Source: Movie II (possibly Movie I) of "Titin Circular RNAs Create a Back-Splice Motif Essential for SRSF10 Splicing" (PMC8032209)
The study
The authors use lentiviral shRNAs against the back-splice junction of cTTN1, a circular RNA made from the titin (TTN) transcript, to knock it down in cardiomyocytes derived from human induced pluripotent stem cells (hiPSC), and test what it does in these cells.

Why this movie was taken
It is one of two movies that go with the contraction analysis of engineered heart tissues made from these cardiomyocytes. One tissue is filmed in a single panel, in a colour view through a round field, with no printed labels, clock or scale bar. No fluorescent marker is described for this recording. The pair presumably compares a non-targeting control shRNA (shSCR) with the cTTN1 shRNA; which of the two is shown here is unsure. Tissues were analysed 7 and 14 days after they were generated; the day of this one is not stated. Contraction amplitude was measured with the MUSCLEMOTION algorithm. Frame interval and scale are unknown; about half of the frames are duplicates.

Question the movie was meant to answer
How does the engineered heart tissue contract, and does its contraction depend on cTTN1?

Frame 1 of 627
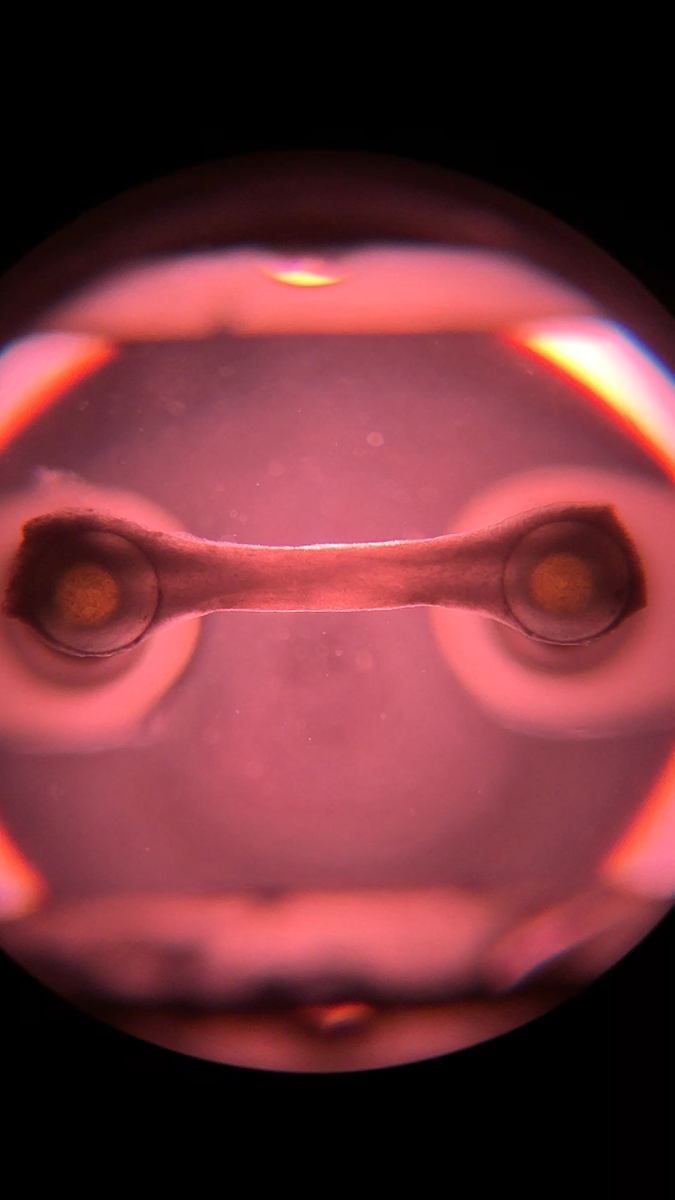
The cardiomyocytes, derived from hiPSCs, have built a miniature strip of heart muscle between two posts. In tissues of this kind, cells cast in a hydrogel pull on the matrix over days, squeezing it into a dense band; the posts resist, and that tension aligns the cells along the long axis. Each beat starts with an action potential that spreads through gap junctions and lets calcium in, which triggers further release from the sarcoplasmic reticulum. Myosin then pulls on actin in the sarcomeres, and the strip shortens against the posts, which, if flexible, spring back and re-stretch it as calcium is cleared. Titin spans each half-sarcomere as scaffold and spring. The experiment asks whether cTTN1, a circular RNA made from the titin transcript, is needed for that contraction; whether this tissue carries shSCR or the cTTN1 shRNA is unsure.

Here the tissue is already well compacted: it has drawn into a narrow, smooth-edged, continuous waist that widens into thick, light-blocking cuffs around both posts. Its slightly inward-curving edges fit a band under tension, and faint lengthwise streaks suggest, without resolving cells, axial alignment. One frame cannot tell whether the muscle is resting or mid-beat; it serves as the reference for later shortening.

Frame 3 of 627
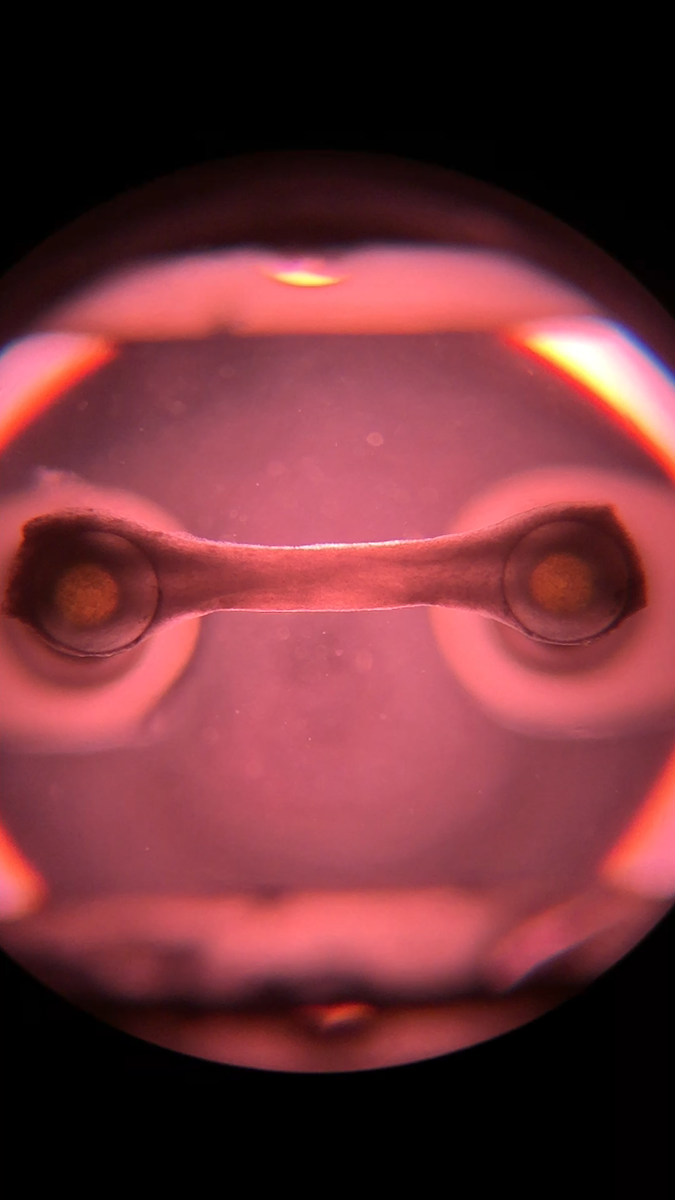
The muscle strip holds its length and shape over these two frames: both posts, the cuffs around them and the edges of the waist stay where they were, so no beat is visible here. The cardiomyocytes are probably between beats, with calcium low and few myosin heads cycling, while resting tension in the compacted matrix and the cells, part of it carried by titin, balances the pull of the posts. A pause near peak shortening would look equally still, and the interval may hold only one new image because many frames are duplicates, so this stillness says nothing yet about beating rate, strength or the effect of cTTN1. The slight difference in brightness lies mostly in the surrounding bath and is not a tissue response.

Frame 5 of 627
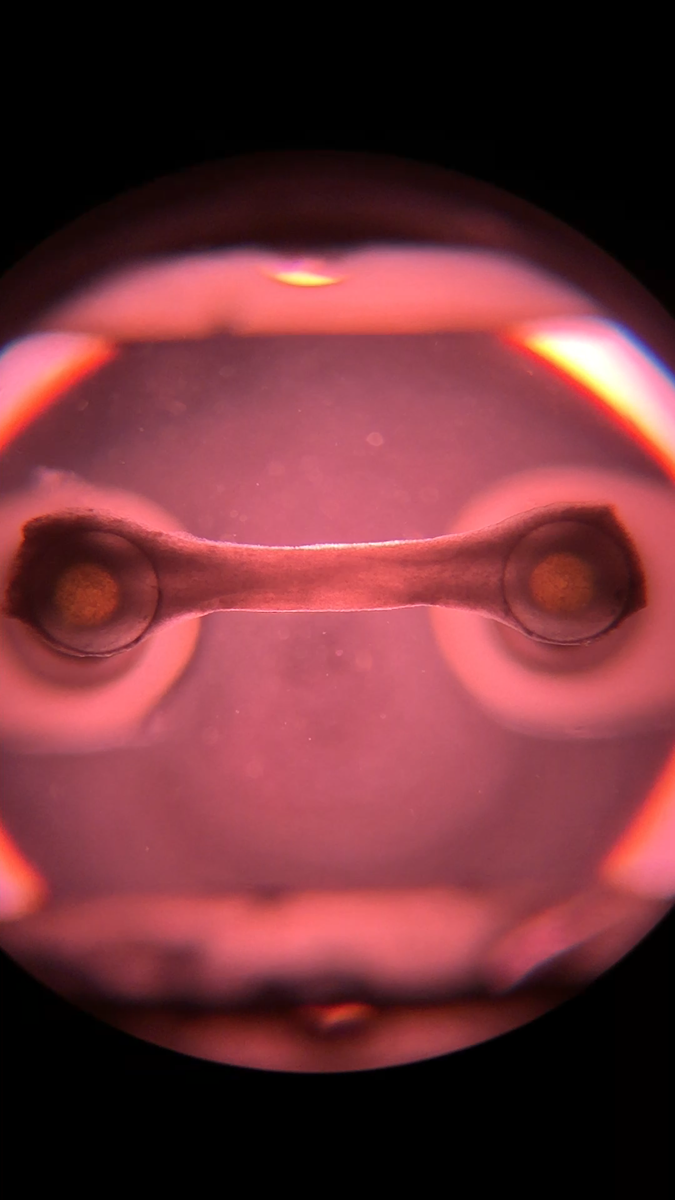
The engineered muscle still does not visibly shorten: the waist keeps its width, and both posts and the dense cuffs gripping them stay in place, so no beat has begun in the frames so far. An unchanged length means the tissue's inward pull and the posts' resistance remain balanced. That fits a continued pause between beats, in which the cardiomyocytes are probably repolarised, with SERCA and the sodium-calcium exchanger keeping cytosolic calcium low so that tropomyosin blocks most myosin binding sites on actin. The longer the strip holds still, the less likely a brief hold at peak shortening becomes, but with duplicated frames and no known interval this is only a weak argument. It gives no information yet on rate, amplitude or cTTN1.

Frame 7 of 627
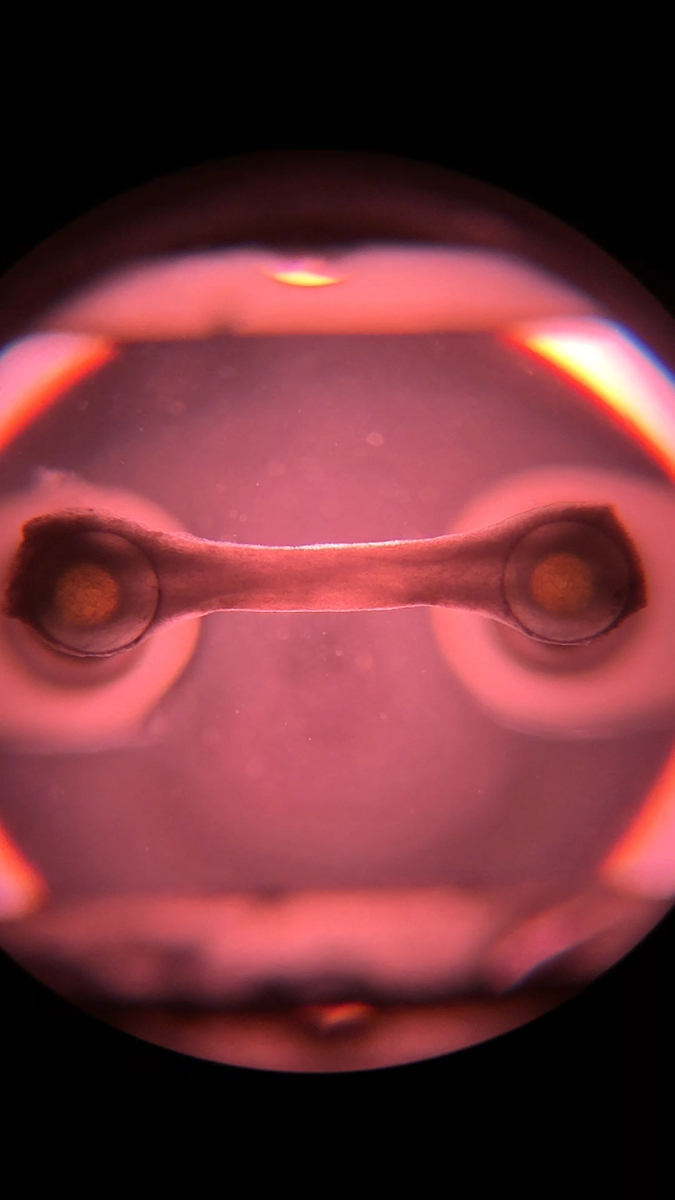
The engineered muscle again shows no visible shortening: the waist, both cuffs and both posts keep their positions, so the strip is still holding a steady length against the posts. The cardiomyocytes are probably still in diastole. In other hiPSC-derived cardiac tissues that beat spontaneously, some cells drift slowly toward threshold between beats, and coupled neighbours then fire almost together. Such electrical drift would leave no trace in this unlabelled view until calcium rises enough to activate the sarcomeres and move the tissue.

No local twitching is seen along the waist either, though small movements of single cells would not be resolved here. The frames therefore extend the resting baseline but do not yet show whether the strip beats as one unit, how strongly it contracts, or whether cTTN1 matters.

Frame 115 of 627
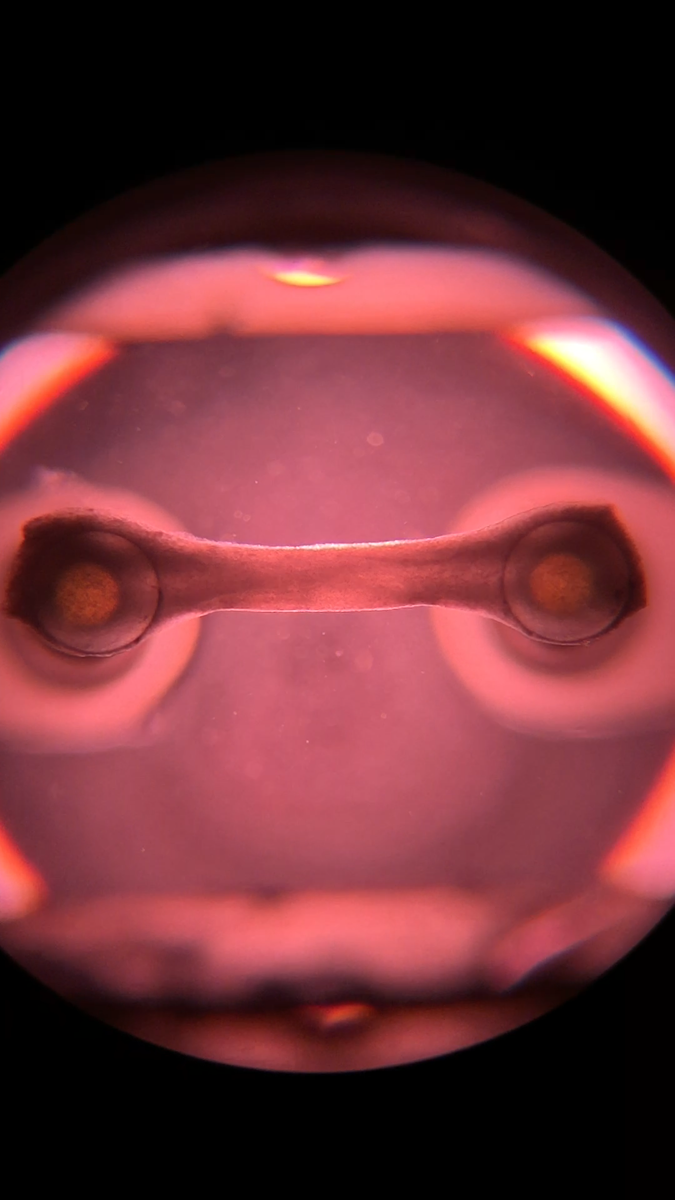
The engineered muscle has now beaten twice, so the earlier stillness was diastole. It shortens in two discrete twitches, strongest near frames 19 and 69, and each draws both posts inward by similar amounts while the chamber edge stays still. The posts come together by about 1.2% of their spacing, a small but clear shortening, and between the twitches they return to their starting distance.

Each twitch takes about 10 frames to build and about 10 to fade. A rise and fall this brief, shared by the whole strip, fits cardiomyocytes fired almost together through gap junctions: calcium activates the sarcomeres, then its removal lets cross-bridges detach while the bent posts re-stretch the tissue. Neither voltage nor calcium is reported here, so that chain is inferred.

At frame 115 the posts have just begun to move inward again, by a few percent of a full twitch, so this frame catches the probable start of a third beat. The cuffs do not slip on the posts. Two equal beats establish active contraction but say nothing yet about cTTN1.

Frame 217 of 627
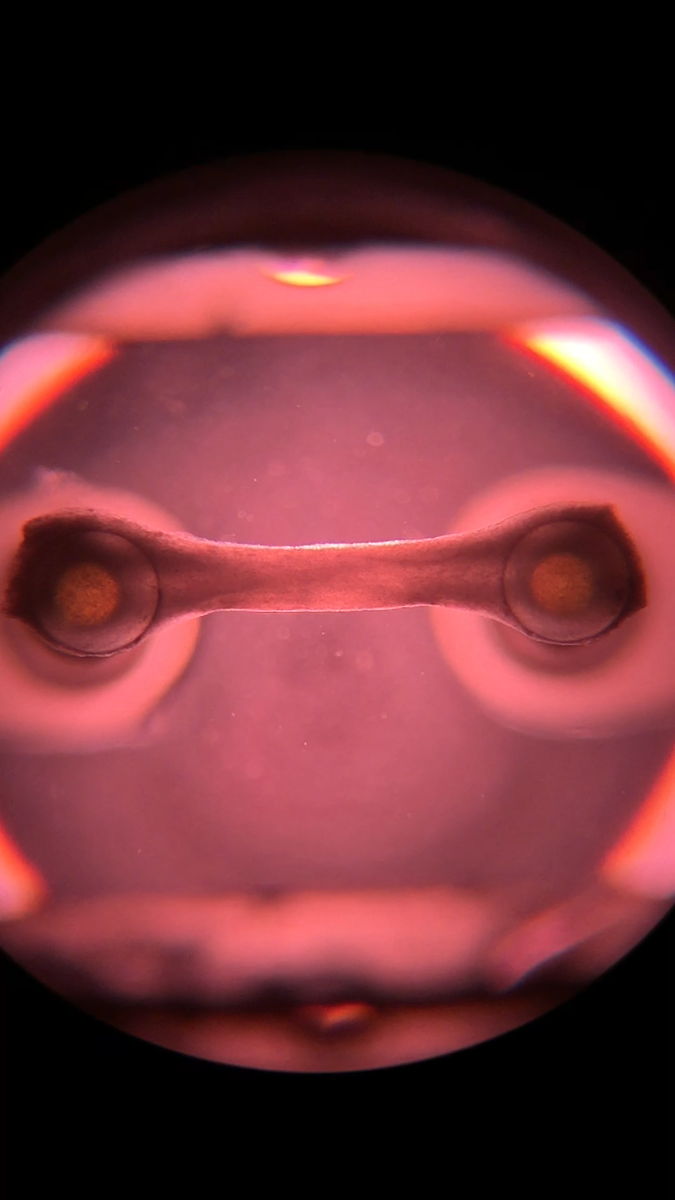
The engineered muscle completes its third and fourth beats, strongest near frames 125 and 177, and is back at resting length by frame 217. Both pull the posts together by about 1.2% of their spacing, as the first two did.

The shortening is made mainly by the waist. It contracts along its length by about 2%, more toward one end than the other, and thickens by about 1%, as tissue that keeps its volume must do. The dense cuffs change little: their outer margins, the post cores and the adjoining ends of the waist all travel inward by nearly the same distance, so the cuffs are carried along as near-rigid attachments. Cells there may contribute little useful shortening, perhaps because the tissue wraps around the post instead of running along the pull, though this is a guess.

The uneven shortening along the waist could come from stronger, denser or better aligned cardiomyocytes at one end, or from softer matrix there. Equal beats and full return argue against slippage or contracture, but do not bear on cTTN1 without a matched tissue.

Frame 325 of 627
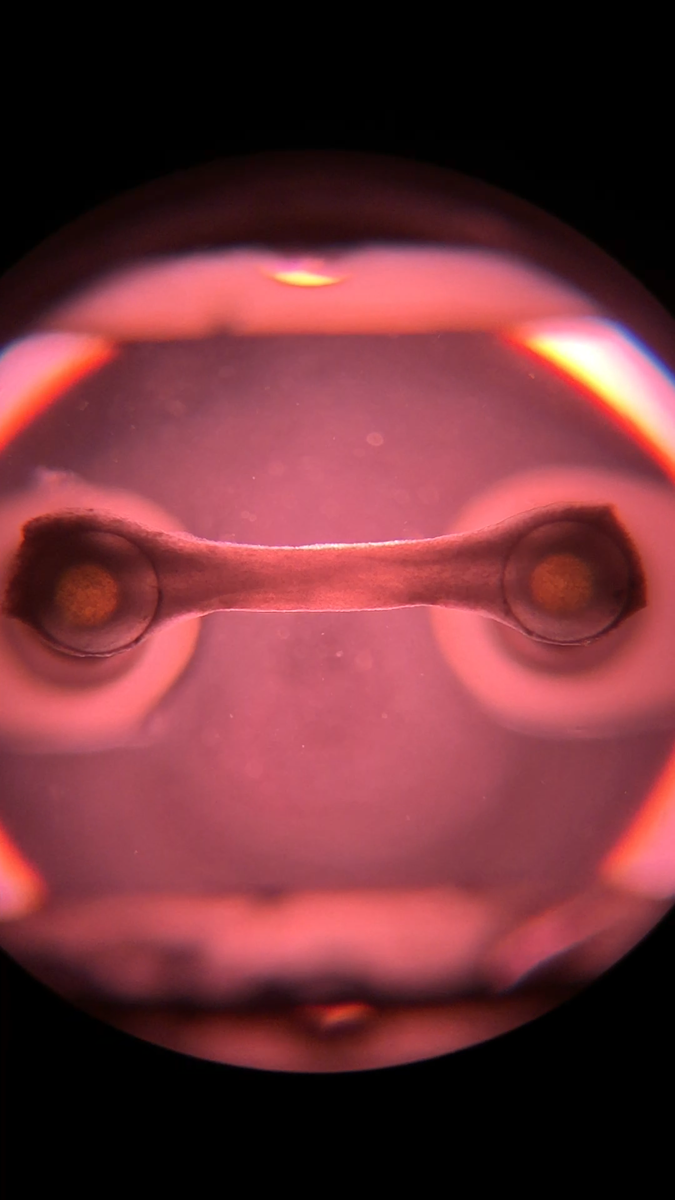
The engineered muscle beats twice more, strongest near frames 233 and 287, and rests again at the same length by frame 325. Beat strength is steady at about 1.2% of the post spacing, so no fatigue or potentiation is visible.

Its rhythm is regular without being clock-like: the five intervals so far run from about 51 to 57 frames. That scatter is larger than the timing error, so fixed-rate electrical pacing looks less likely than a spontaneous pacemaking region. Spontaneously beating hiPSC cardiomyocyte clusters show similar small interval fluctuations, about 3% on average (PMC6773847). In such cells the drift to threshold depends on pacemaker currents and calcium cycling, which vary a little from beat to beat.

The two posts start moving within about one frame of each other. This fits a strip excited almost as one unit, but a pull anywhere along the band would load both posts at once, so post motion cannot locate the pacemaker. The unchanged resting length gives no sign of contracture or yielding matrix.

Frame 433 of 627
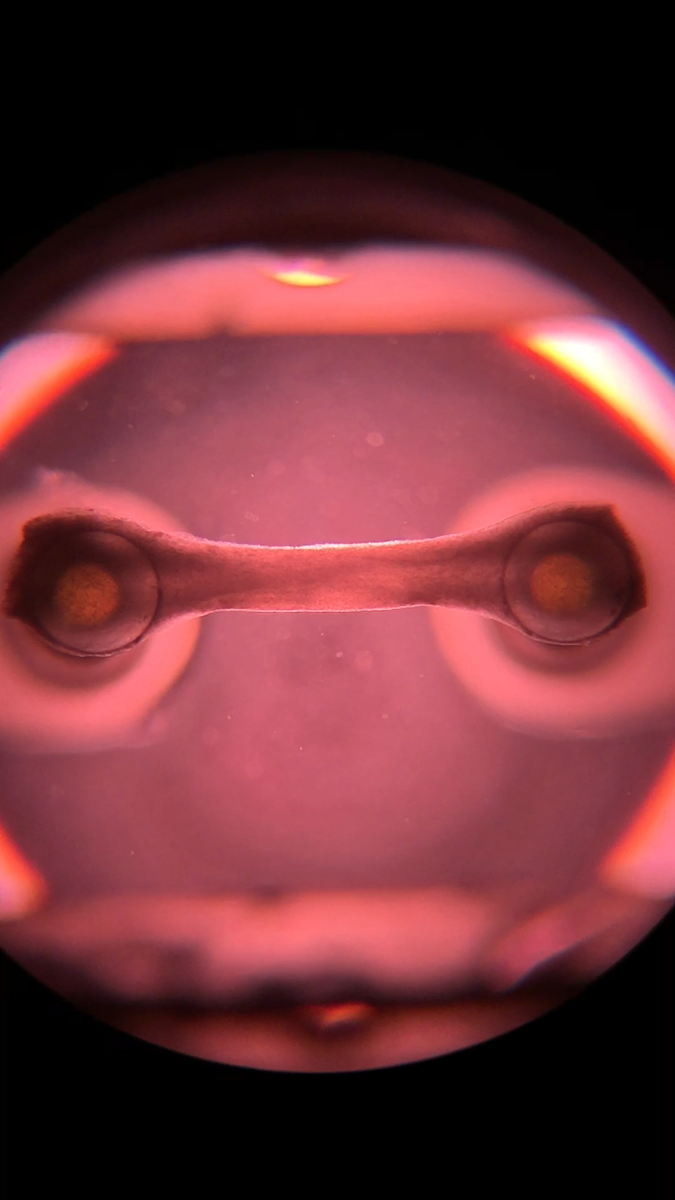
The engineered muscle adds its seventh and eighth beats, strongest near frames 337 and 391, and by frame 433 is again at rest. Each twitch has the usual height and lasts about 13 frames at half height, while the strip spends more than half of each cycle at resting length.

Relaxation is therefore finished well before the next beat. The return is about as quick as the pull, so cytosolic calcium must fall and cross-bridges release fast enough for the bent posts to re-stretch the band. SERCA and the sodium-calcium exchanger probably do the calcium removal, and titin and matrix elasticity help set the length regained, but the movie cannot separate these contributions.

MUSCLEMOTION suits this kind of motion: it measures how far pixels differ from a resting reference frame and its output tracks post-derived force in engineered heart tissues (PMC5805275). It has no direction and gives no absolute force unless calibrated. The small, reproducible amplitude could come from weak myocytes, few of them, or stiff posts; one tissue cannot assign it to cTTN1 loss.

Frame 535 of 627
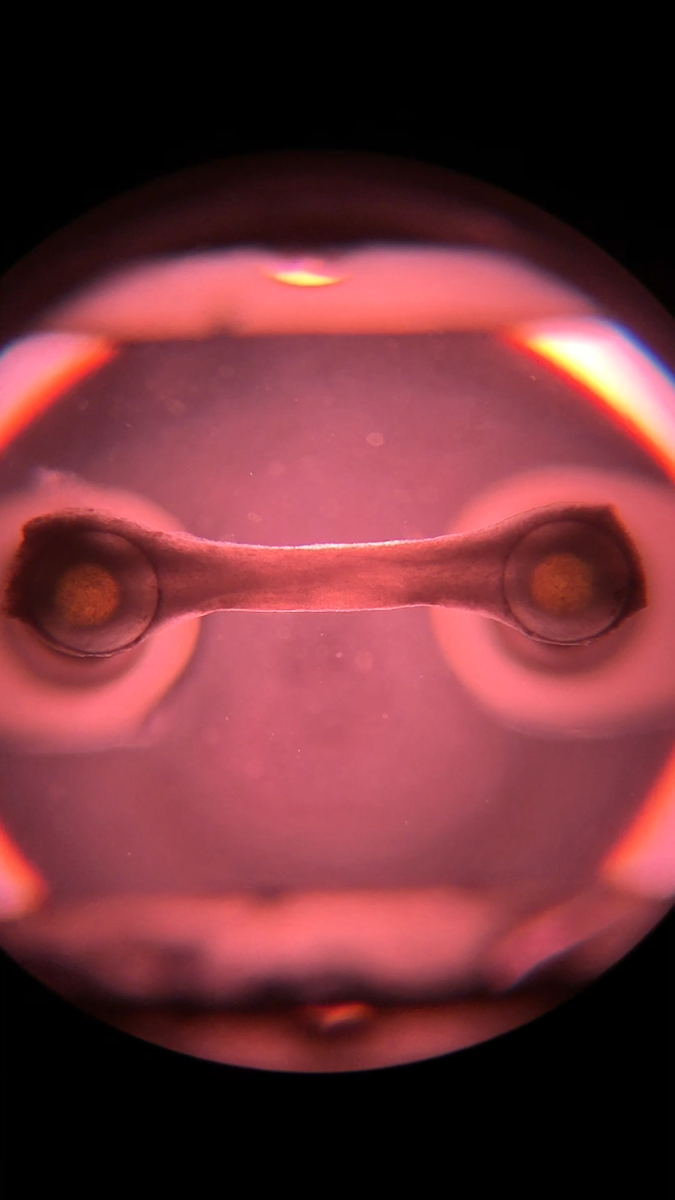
The engineered muscle beats a ninth and tenth time, strongest near frames 449 and 501, and has returned to rest by frame 535. The pull is still about 1.2% of the post spacing and both posts take part equally, so the myocytes have lost no visible strength.

The ninth beat came after the longest pause so far, about 58 frames, and the tenth followed about 52 frames later, yet their heights match. In heart muscle a longer diastole can change the next beat by altering how much calcium the sarcoplasmic reticulum reloads; here any such effect is too small to see over this narrow range of intervals.

The movement belongs to the tissue: the chamber edge stays still while the posts approach each other in opposite directions. Bath specks drift slowly and independently of the beats. Resting length, cuff grip and waist outline are unchanged, which fits a band whose matrix and cytoskeleton carry the repeated load without yielding. This steadiness alone cannot say whether cTTN1 is present or needed.

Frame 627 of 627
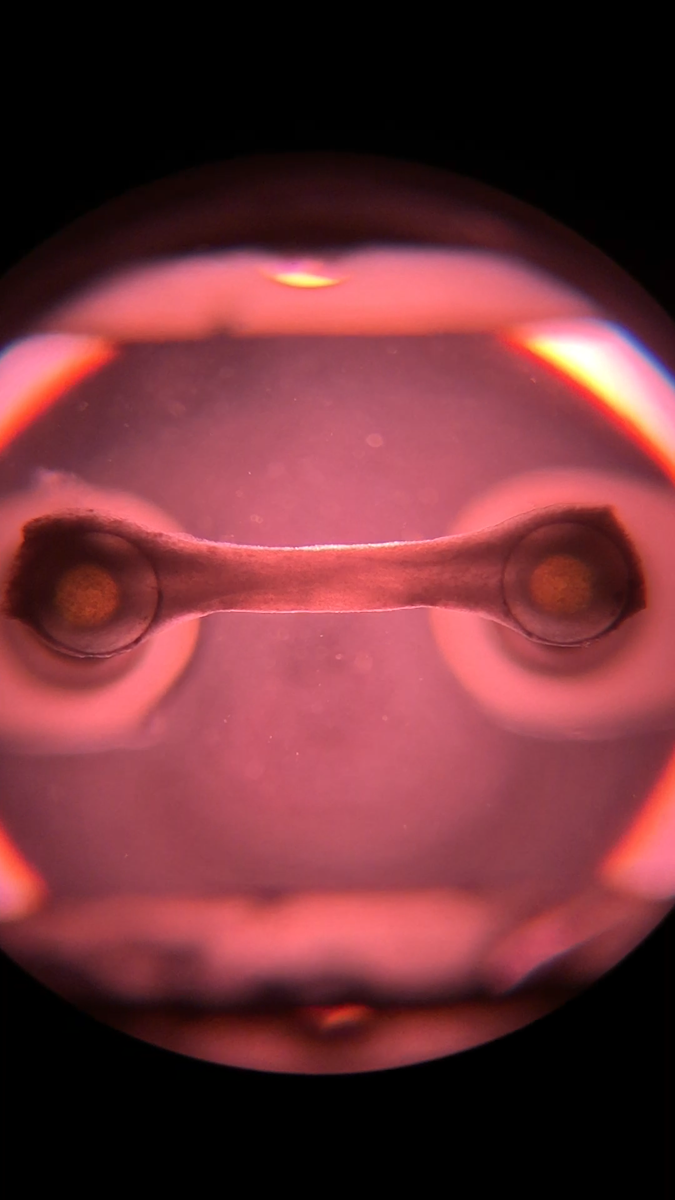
The engineered muscle completes its eleventh and twelfth beats, strongest near frames 555 and 611, and the recording ends just after the last one has relaxed. Both reach the same height as the first beats, and the posts finish at their original spacing, so neither active shortening nor resting length has drifted. From about frame 619 the tissue and the chamber edge shift sideways together; this is movement of the whole view and does not change the distance between the posts.

Twelve near-identical twitches show that excitation reaches the contractile cells reliably, with no skipped or weakened beat. Sarcomeres, cell junctions and matrix together transmit the pull to both posts, and passive elements probably including titin help hold the band intact between beats.

The amplitude is nonetheless small, about 1.2% of the post spacing. Impaired calcium release, poor sarcomere assembly, few myocytes or stiff posts could each limit it. Whether loss of cTTN1 is the reason needs shSCR and knockdown tissues of known identity, measured on the same day and on the same posts.

